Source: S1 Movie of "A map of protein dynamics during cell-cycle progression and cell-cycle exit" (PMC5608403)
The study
The authors film CDK2 activity in single, asynchronously cycling human cells, then fix and stain the same cells for cell-cycle proteins, so that each cell's staining can be matched to its history.

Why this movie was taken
It shows the live-cell readout in untreated MCF10A human mammary epithelial cells, in full growth medium. Left panel: the mVenus-tagged CDK2 sensor (DHB-mVenus), in grey. Phosphorylation by CDK2 moves the sensor from nucleus to cytoplasm, so a dark nucleus in a brighter cytoplasm means high activity and a bright nucleus means low activity. Overall brightness is not the readout. A coloured arrow marks the followed cell. Right panel: that cell's CDK2 activity (cytoplasmic:nuclear ratio) against time, in the arrow's colour. Widefield, 10X objective, one image every 12 min for 24 h; clock in hours above the image; no scale bar. The caption mentions four marked cells; the supplied end frames show only a blue and a red one, and the clock may restart for each cell.

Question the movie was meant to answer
How does CDK2 activity change over time in individual unperturbed cells, including around division, and is the course the same from cell to cell?

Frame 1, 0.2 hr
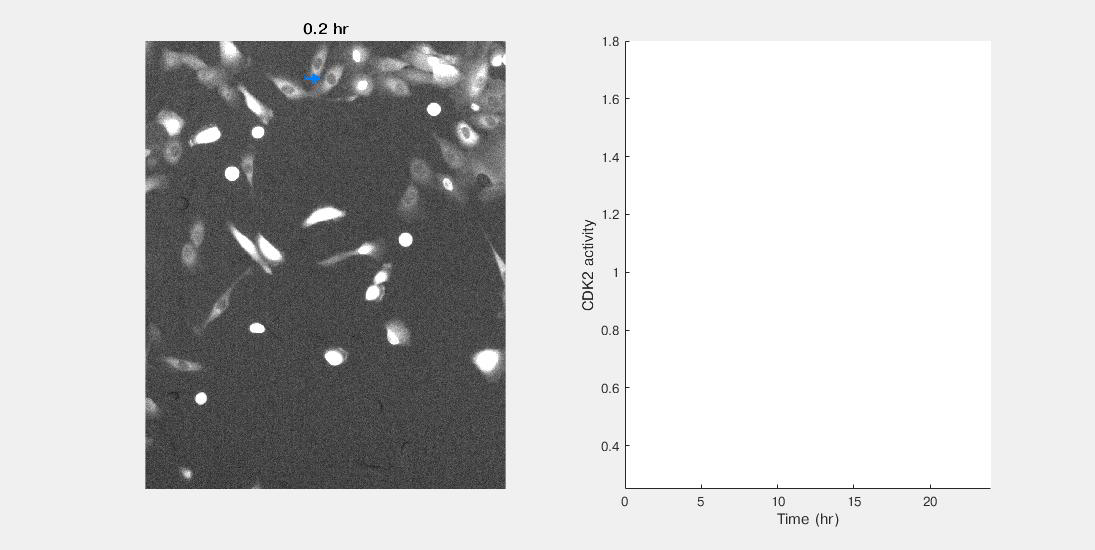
These MCF10A mammary epithelial cells are cycling out of step with one another, each reporting its own CDK2 activity through DHB-mVenus. From other work, cyclin E and then cyclin A activate CDK2 to drive cells from G1 through S phase and G2, while inhibitors such as p21 restrain it. Phosphorylation of the sensor favours its nuclear export, so its distribution follows the balance between CDK2 and opposing phosphatases; cyclin A–CDK1 can phosphorylate it too, so late in the cycle CDK1 may contribute (PMC7213986). In MCF10A cells, activity is known to fall at mitosis, after which daughters either rebuild it promptly or stay low in a quiescent-like state (PMC6433297). The movie asks whether individual unperturbed cells share one such course.

The population already spans different states. The followed cell, a spread cell at the arrow's tip, has a nucleus darker than its cytoplasm, as do its close neighbours, so CDK2 is active and they are probably in S or G2. Close by, a cell with a bright centre in dimmer cytoplasm has probably retained the sensor in its nucleus, as expected in early G1 or quiescence. The intensely bright spindle-shaped cells are saturated and cannot be read, and the compact round ones could be mitotic, loosely attached or dying. The activity trace is still empty, so no trend is established.

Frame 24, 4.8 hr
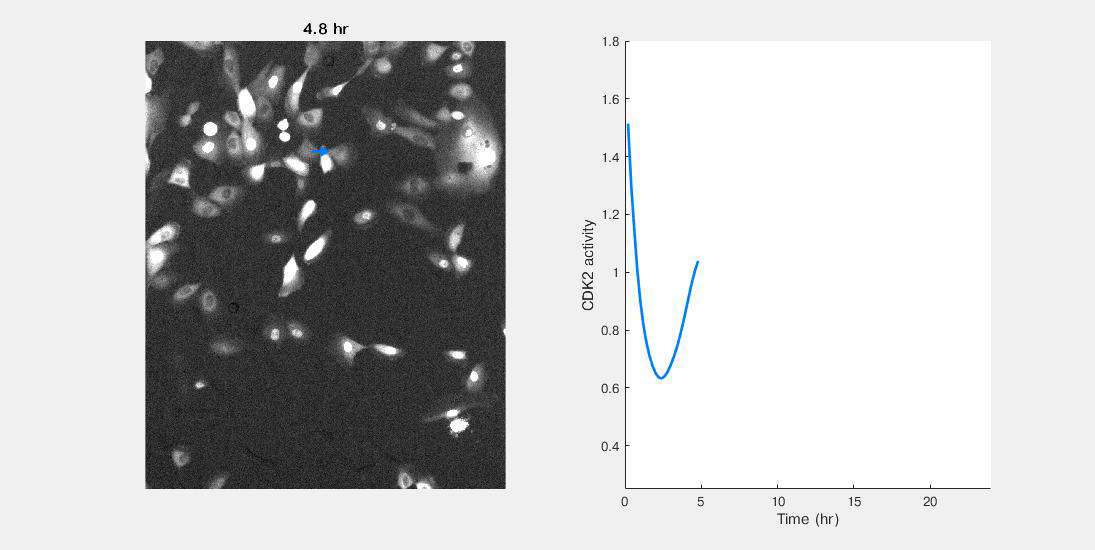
The followed cell divides, losing most of its CDK2 activity, and the daughter then tracked rebuilds it without settling into a low state. The mother keeps a dark nucleus at 0.4 hr, rounds into a compact bright ball by 0.8 hr and is two balls at 1.2 hr; by 2 hr these have spread into two small, dim cells with nuclei brighter than their cytoplasm. The ratio falls from about 1.5 to 0.63 by roughly 2.4 hr, steeply at first, so the fall marks mitosis and exit into G1, probably through cyclin A destruction by APC/C while phosphatases return the sensor to the nucleus. The smooth trace blurs the timing, since it is already falling before the cell rounds.

The ratio then climbs to about 1.04 by 4.8 hr, when the daughter's nucleus hardly stands out from the cytoplasm. This prompt recovery suggests that cyclin E–CDK2 is already outpacing p21, committing the cell to another cycle.

Not every cell does this. A compact round cell lower in the field has given way by 1 hr to two small cells, so it was probably mitotic. Both presumed sisters still hold the sensor in bright nuclei at 4.8 hr, so their CDK2 remains low, from either a longer G1 or quiescence.

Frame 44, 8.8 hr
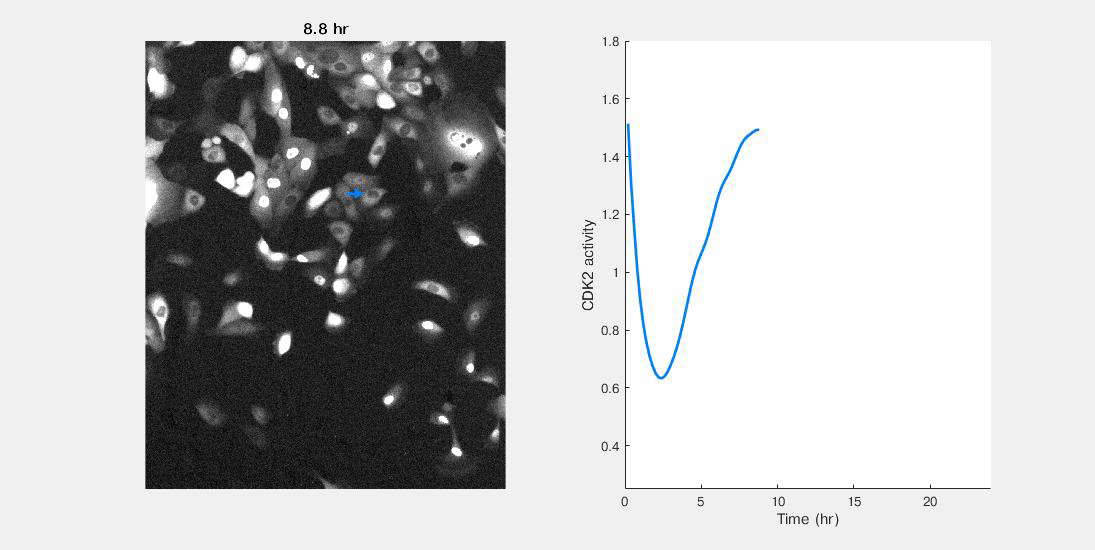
The followed cell keeps building CDK2 activity to about 1.49 by 8.8 hr, near its level at the start, so the prompt recovery has become a sustained commitment to another cycle. Its nucleus is now darker than the cytoplasm. The rise slows, from roughly 0.16 per hour until 6.2 hr to almost flat at the end. Cyclin A–CDK2 has probably joined cyclin E–CDK2 and the cell is probably in S phase, but no DNA marker shows this. The slowing could be a true pause, the sensor nearing its limit, or smoothing at the trace's end.

Nearby, another cell rounds up by 6.8 hr and becomes a doublet by 7.4 hr, and two more rounded doublets appear by the followed cell at 6.8 hr, probably further divisions. Meanwhile, several flattened cells in the cluster keep the sensor in bright nuclei from 6.2 to 8.8 hr. Their CDK2 stays low in the same medium, fitting prolonged G1 or quiescence.

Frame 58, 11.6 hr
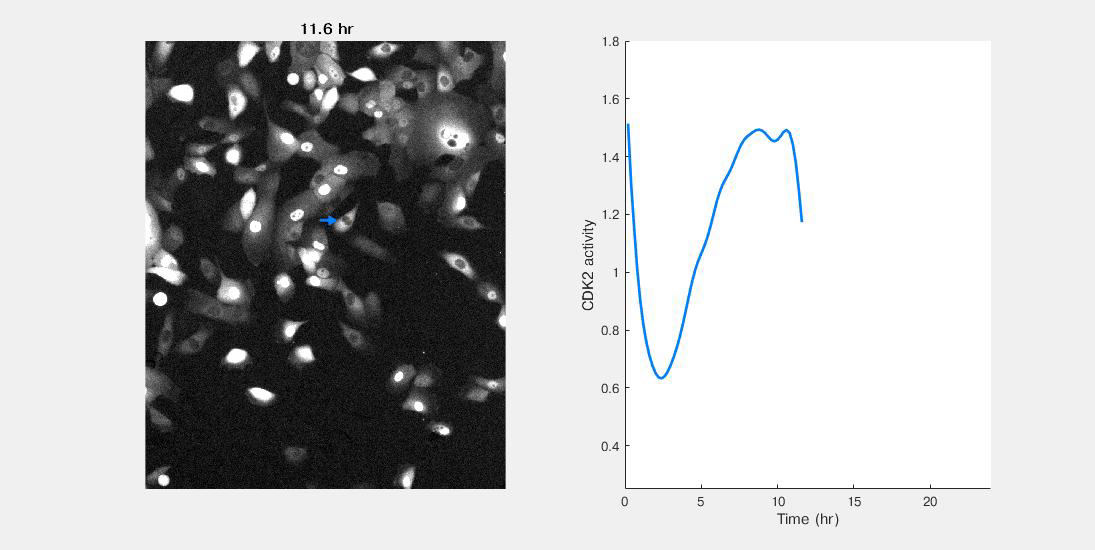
The followed cell holds high CDK2 activity for the whole of this interval, although its plotted ratio has begun to drop. The ratio stays between 1.45 and 1.49 until 10.6 hr, so the earlier slowing was a real plateau in the readout, though sensor saturation could still cause it. The plotted line then falls to about 1.17 by 11.6 hr, as steeply as around the first division. Yet the cell is still tapered, not rounded, and at 11.4–11.6 hr its cytoplasm remains roughly 1.4–1.6 times as bright as its nucleus, no lower than on the plateau. The cell itself has therefore not visibly lost activity, and smoothing has probably drawn a mitotic fall ahead of its time, as it did at the first division. This argues against p21 shutting CDK2 down in G2. The cell has now been cycling for just over 10 hours since its birth at 1.2 hr; MCF10A cells most often take about 13 hours between divisions (PMC6433297), so a mitosis soon would put it on the short side.

Below the flat cluster, a cell that is round at 10.6 hr is a doublet by 11.2 hr, probably a division. The cluster's flattened cells still keep the sensor in bright nuclei, now for over five hours, strengthening the case for prolonged G1 or quiescence.

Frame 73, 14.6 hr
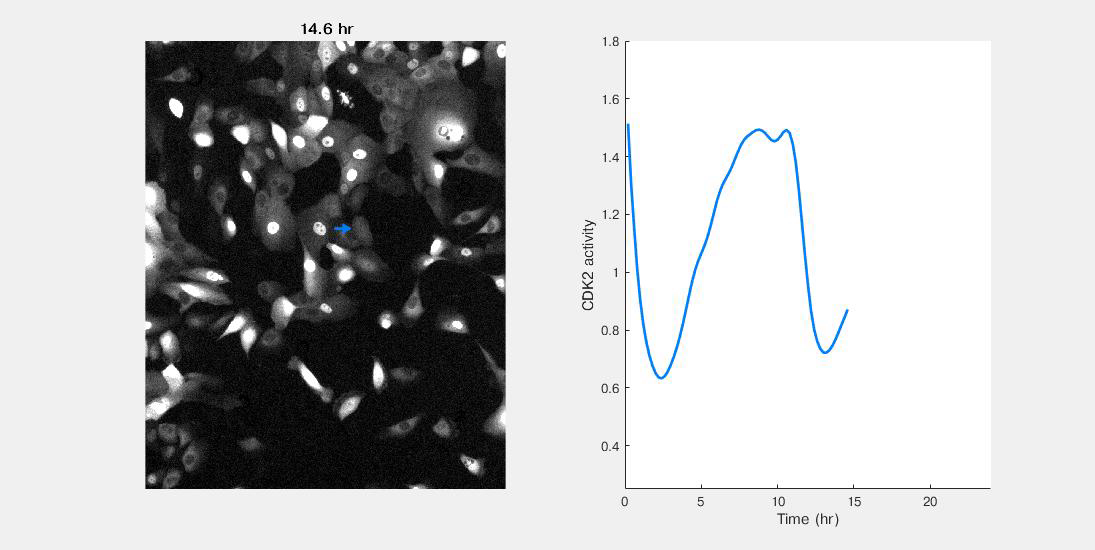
The followed cell divides, and the daughter now tracked is already rebuilding CDK2 activity. The tapered cell rounds into a bright ball at 11.8 hr, is constricted into a doublet at 12 hr and is two cells at 12.2 hr, 10.8 hours after its own birth. Both sisters then flatten and dim over the next hour. The ratio falls to about 0.72 near 13.1 hr, so mitotic exit explains the plotted drop. Cyclin A loss and phosphatases probably reset the sensor, as the nucleus is slightly brighter than the cytoplasm at 13 hr.

The ratio then climbs to about 0.87 by 14.6 hr, resembling the first recovery. Two prompt recoveries in successive generations suggest this lineage inherits conditions favouring cyclin E–CDK2 over p21, though the new rise is too short to prove commitment.

Just above it, a cell that is round at 12.2 hr is a doublet by 12.6 hr, probably another division. The flattened cells still hold the sensor in bright nuclei after more than eight hours, making quiescence more likely than a merely slow G1.

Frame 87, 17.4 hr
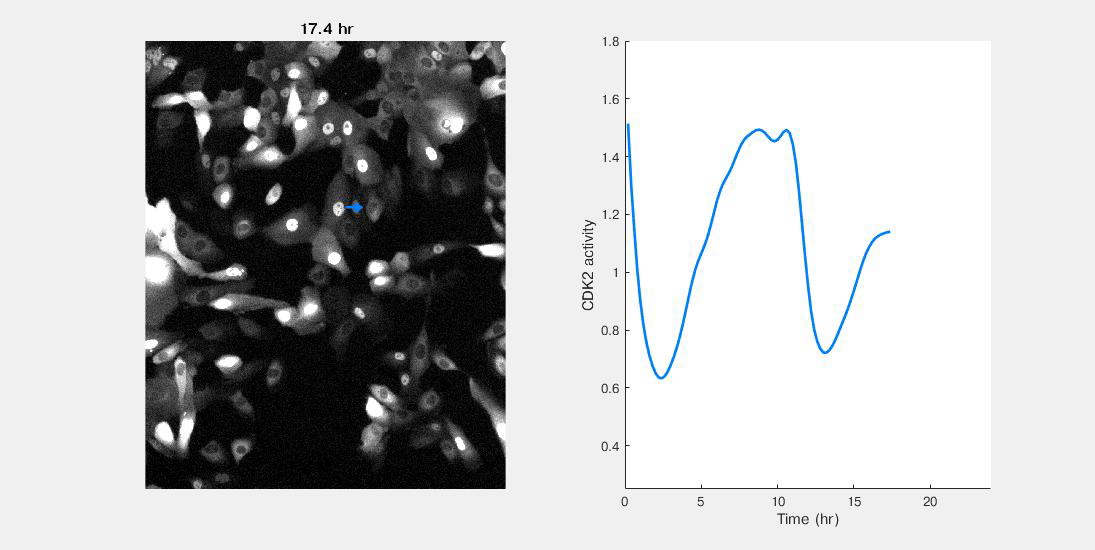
The tracked daughter raises CDK2 activity well past the early recovery and then slows at an intermediate level. Its ratio climbs from 0.87 to 1.03 by 15.6 hr, about 0.16 per hour as before, then gains only about 0.03 from 16.4 to 17.4 hr, ending near 1.14. It shows little contrast between nucleus and cytoplasm, as that ratio implies. It is also slower than the first recovery: at the same time after its trough, the ratio was already about 1.3.

The sensor is well below its previous plateau, so saturation cannot explain the slowing. Cyclin E–CDK2 probably met more p21, perhaps from mild damage inherited from the mother cycle, or cyclin A is accumulating later. Crowding by neighbours is another possibility. A pause need not mean exit, since activity has not fallen.

Right beside it, a cell divides at 15 hr, and from 15.6 to 17.4 hr a small cell there, probably one of its daughters, keeps a nucleus much brighter than its surroundings. The two neighbours share medium and contacts, yet one rebuilds CDK2 after mitosis while the other stays low. The flattened cells still hold the sensor in bright nuclei, now for over 11 hours, strengthening the case for quiescence beside cycling cells.

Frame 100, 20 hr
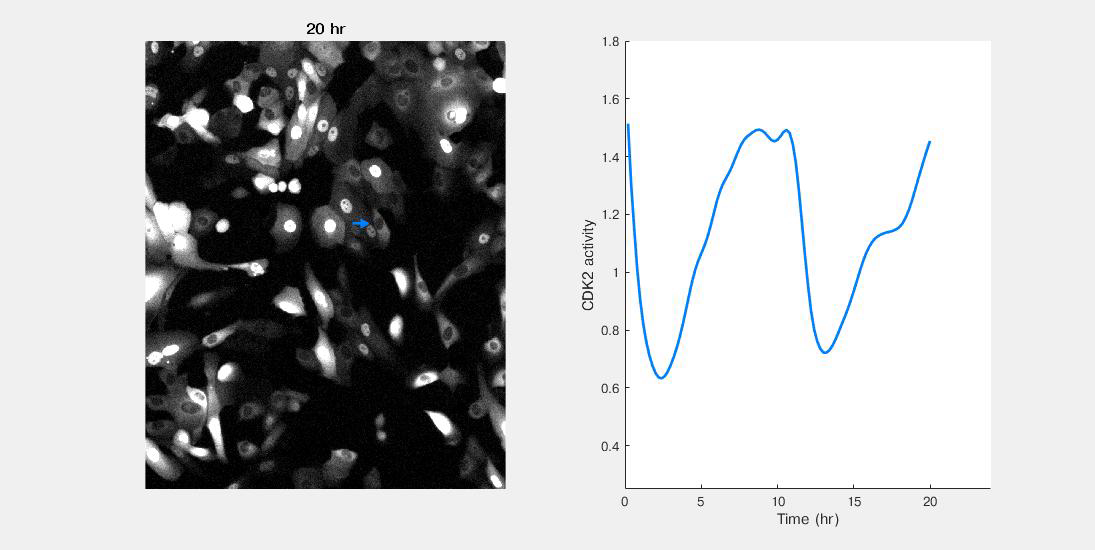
The tracked daughter overcomes its pause and resumes raising CDK2 activity, so the slowing was a delay within a continuing cycle. Its ratio barely changes until about 18.2 hr, then climbs from roughly 1.21 at 18.6 hr to 1.45 by 20 hr, at the pace of the early recovery. It reaches 1.45 about 1.3 hours later after its trough than in the first cycle. Cyclin E–CDK2 may have overcome p21 by promoting its degradation at S-phase entry, or cyclin A may have begun adding to activity; neither is shown. Because a neighbour with a brighter nucleus lies against this cell, signal overlap could also have contributed to the apparent pause.

Lower in the field, a cell with a dark nucleus at 18.6 hr is a doublet by 19.2 hr, consistent with division following high CDK2. The flat cells still retain the sensor in bright nuclei after nearly 14 hours, so they remain probably quiescent beside dividing cells.

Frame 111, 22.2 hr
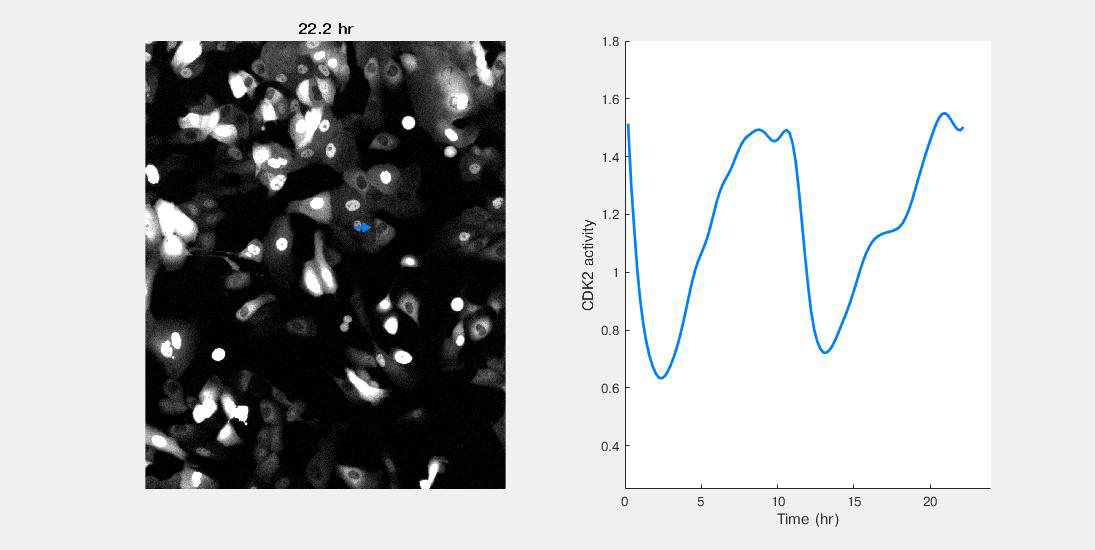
The tracked daughter has brought its delayed rise up to the level of the first plateau and now holds high CDK2 activity, probably in late S or G2 with cyclin A–CDK2 dominant. Its ratio peaks near 1.55 at about 20.9 hr, 7.8 hours after its trough versus roughly 6.4 in the first cycle, so the pause cost it over an hour without lowering the level reached. The shallow dip to about 1.49 resembles the one in the first plateau. It is far slower than the mitotic falls, and the cell stays flat with a dark nucleus, so it has not entered mitosis. Slightly exceeding the first plateau weakly argues against fixed sensor saturation there.

Below it, a bright neighbour rounds up by 21.4 hr, becomes a doublet by 21.8 hr and separates by 22.2 hr, probably a division. The flattened cells still retain the sensor in bright nuclei after about 16 hours while moving and changing shape, so their low CDK2 fits viable quiescence.

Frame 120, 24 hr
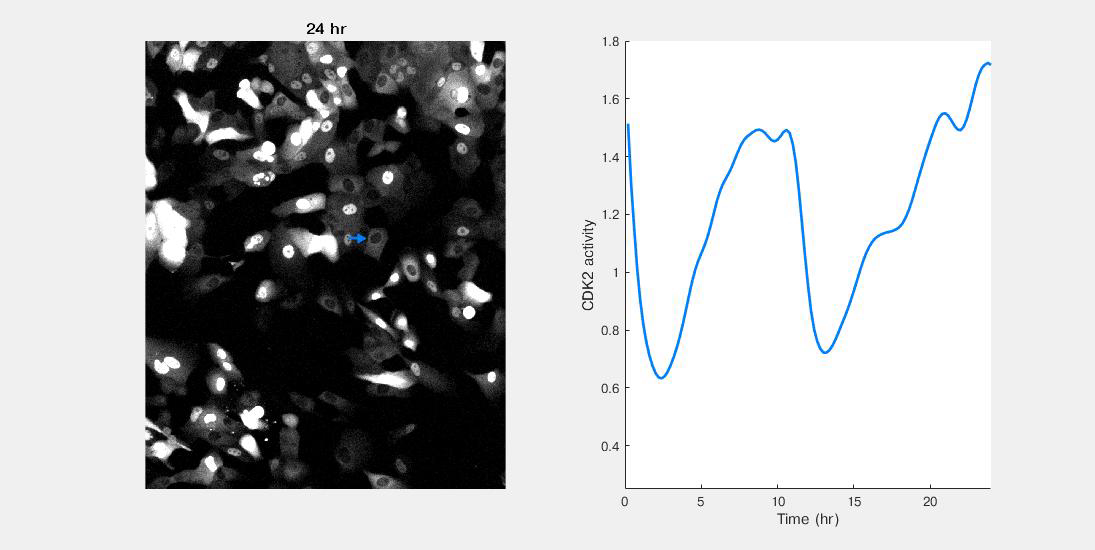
The tracked daughter resumes building CDK2 activity, so the preceding dip was only a brief pause. Its ratio climbs from about 1.49 to 1.72 by 23.8 hr, then levels off, while the cell stays flat with a clearly dark nucleus. Accumulating cyclin A–CDK2 in late S or G2 probably explains this. The first plateau near 1.5 was therefore not the sensor's ceiling. Twelve hours after its birth, this daughter has neither rounded nor divided, whereas its mother divided 10.8 hours after hers. Closely related cells can thus repeat the same course at different speeds and reach different levels.

Lower in the field, two adjacent round cells both become doublets by 23 hr, probably dividing almost together. Another cell, round at 22.2 hr, gives two cells with bright nuclei by 23.4 hr, matching the postmitotic CDK2 drop. Nearby, a ragged cell sheds fragments and is probably dying. The flattened cells still retain the sensor in bright nuclei after nearly 18 hours, consistent with quiescence.

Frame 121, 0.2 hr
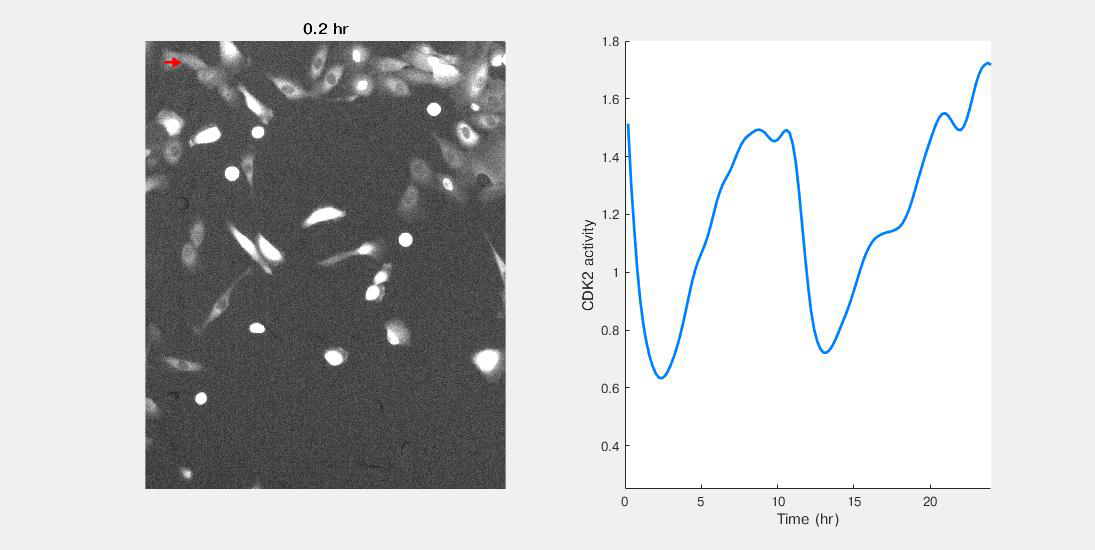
The movie returns to its first hour and follows a second cell in the same field, so the two histories share medium, time and neighbours. Every cell lies where it lay at the start of the first history, including the first followed mother with her dark nucleus; the field looks sparser and brighter than at 24 hr only because growth has not yet happened and the early images have a brighter background. The first lineage's trace stays for comparison.

The newly followed cell, an elongated one at the edge of a loose group, shows little contrast between nucleus and cytoplasm, so its CDK2 activity is probably intermediate. It could be rising through G1 or falling after a recent division. One image cannot separate these, and its trace has not begun.

Its neighbours are out of step, as before. Several spread cells nearby have dark nuclei, fitting S or G2, while another holds the sensor in a bright nucleus, fitting early G1 or quiescence. The bright round cells are saturated; some could be mitotic, poorly attached or dying. The open space leaves many cells with few contacts, so crowding should restrain CDK2 less here than late in the recording, though stress could still do so through p21.

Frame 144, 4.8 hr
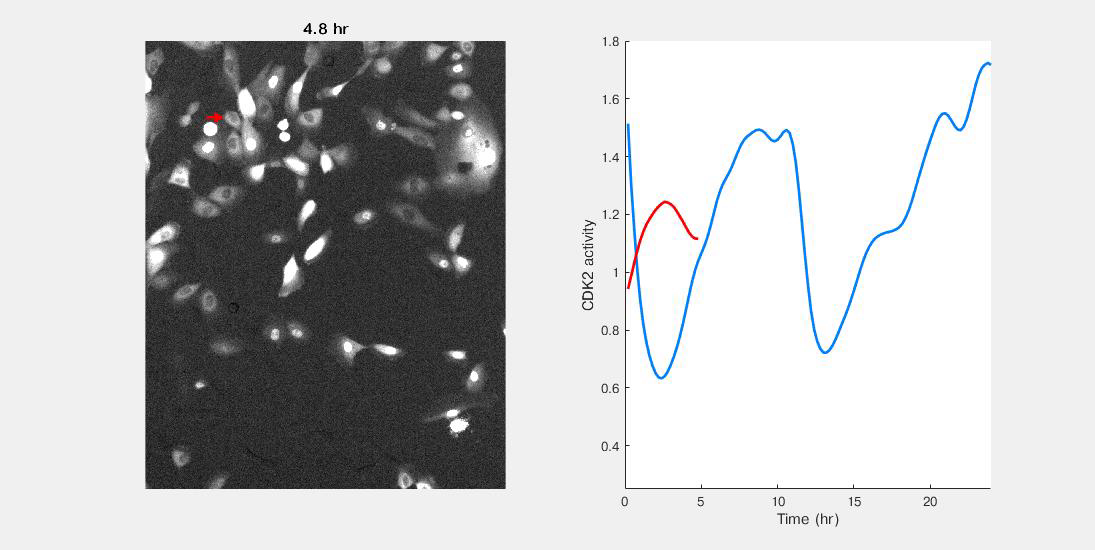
The newly followed cell first builds CDK2 activity and then gives some back without dividing, a course unlike either cycle of the first lineage. Its ratio climbs from about 0.94 to 1.24 by 2.6 hr, so it was rising rather than falling when the recording began. It then declines to about 1.12 by 4.8 hr, levelling at the end. The loss is several times slower than the earlier mitotic falls, and the cell does not round up, so mitotic exit is unlikely. Probably p21 or phosphatases have partly offset cyclin E–CDK2. From about 4 hr, however, brighter cells press against it, and their signal could also distort the ratio. Whether this is a pause or withdrawal is not yet clear.

Around it play the divisions of the same hours seen in the first history, including the lower pair, born by 1 hr, whose nuclei stay bright at 4.8 hr. Nearer the followed cell, one with a dark nucleus at 4 hr rounds up by 4.4 hr and is a doublet at 4.8 hr, a division following high CDK2.

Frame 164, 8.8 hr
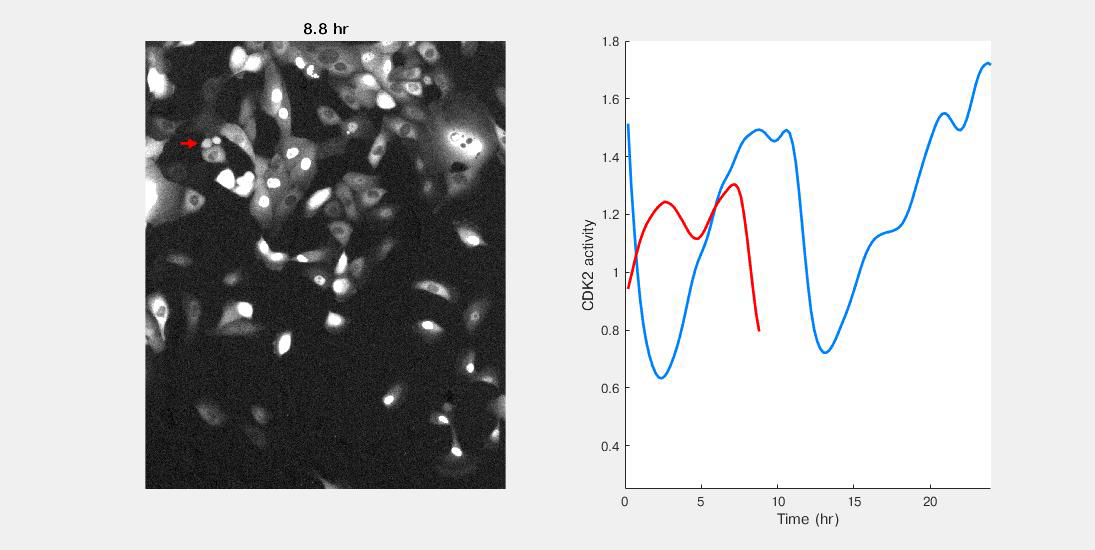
The followed cell recovers its CDK2 activity and then divides, so the earlier decline was a pause rather than withdrawal. Its ratio climbs from about 1.12 to 1.30 by 7.2 hr, then falls to 0.80 by 8.8 hr. The cell is compact with a clearly dark nucleus until 8 hr, loses any distinct nucleus at 8.2 hr, is a bright ball at 8.4–8.6 hr and is two small bright bodies at 8.8 hr. The nuclear envelope has probably broken down by 8.2 hr, which mixes the sensor while mitotic kinase activity may still be high; cyclin loss and phosphatases can then keep the ratio low.

The plotted peak of 1.30 understates its activity before mitosis. At 7.8–8 hr its cytoplasm is still about 1.5 times as bright as its nucleus, much as in the first lineage's mother, while the smoothed line already reads 1.2–1.0. The two cells may therefore enter mitosis from similar sensor levels. CDK1 probably triggers entry.

Several flat neighbours hold the sensor in bright nuclei from 6.8 to 8.8 hr, so their CDK2 stays low.

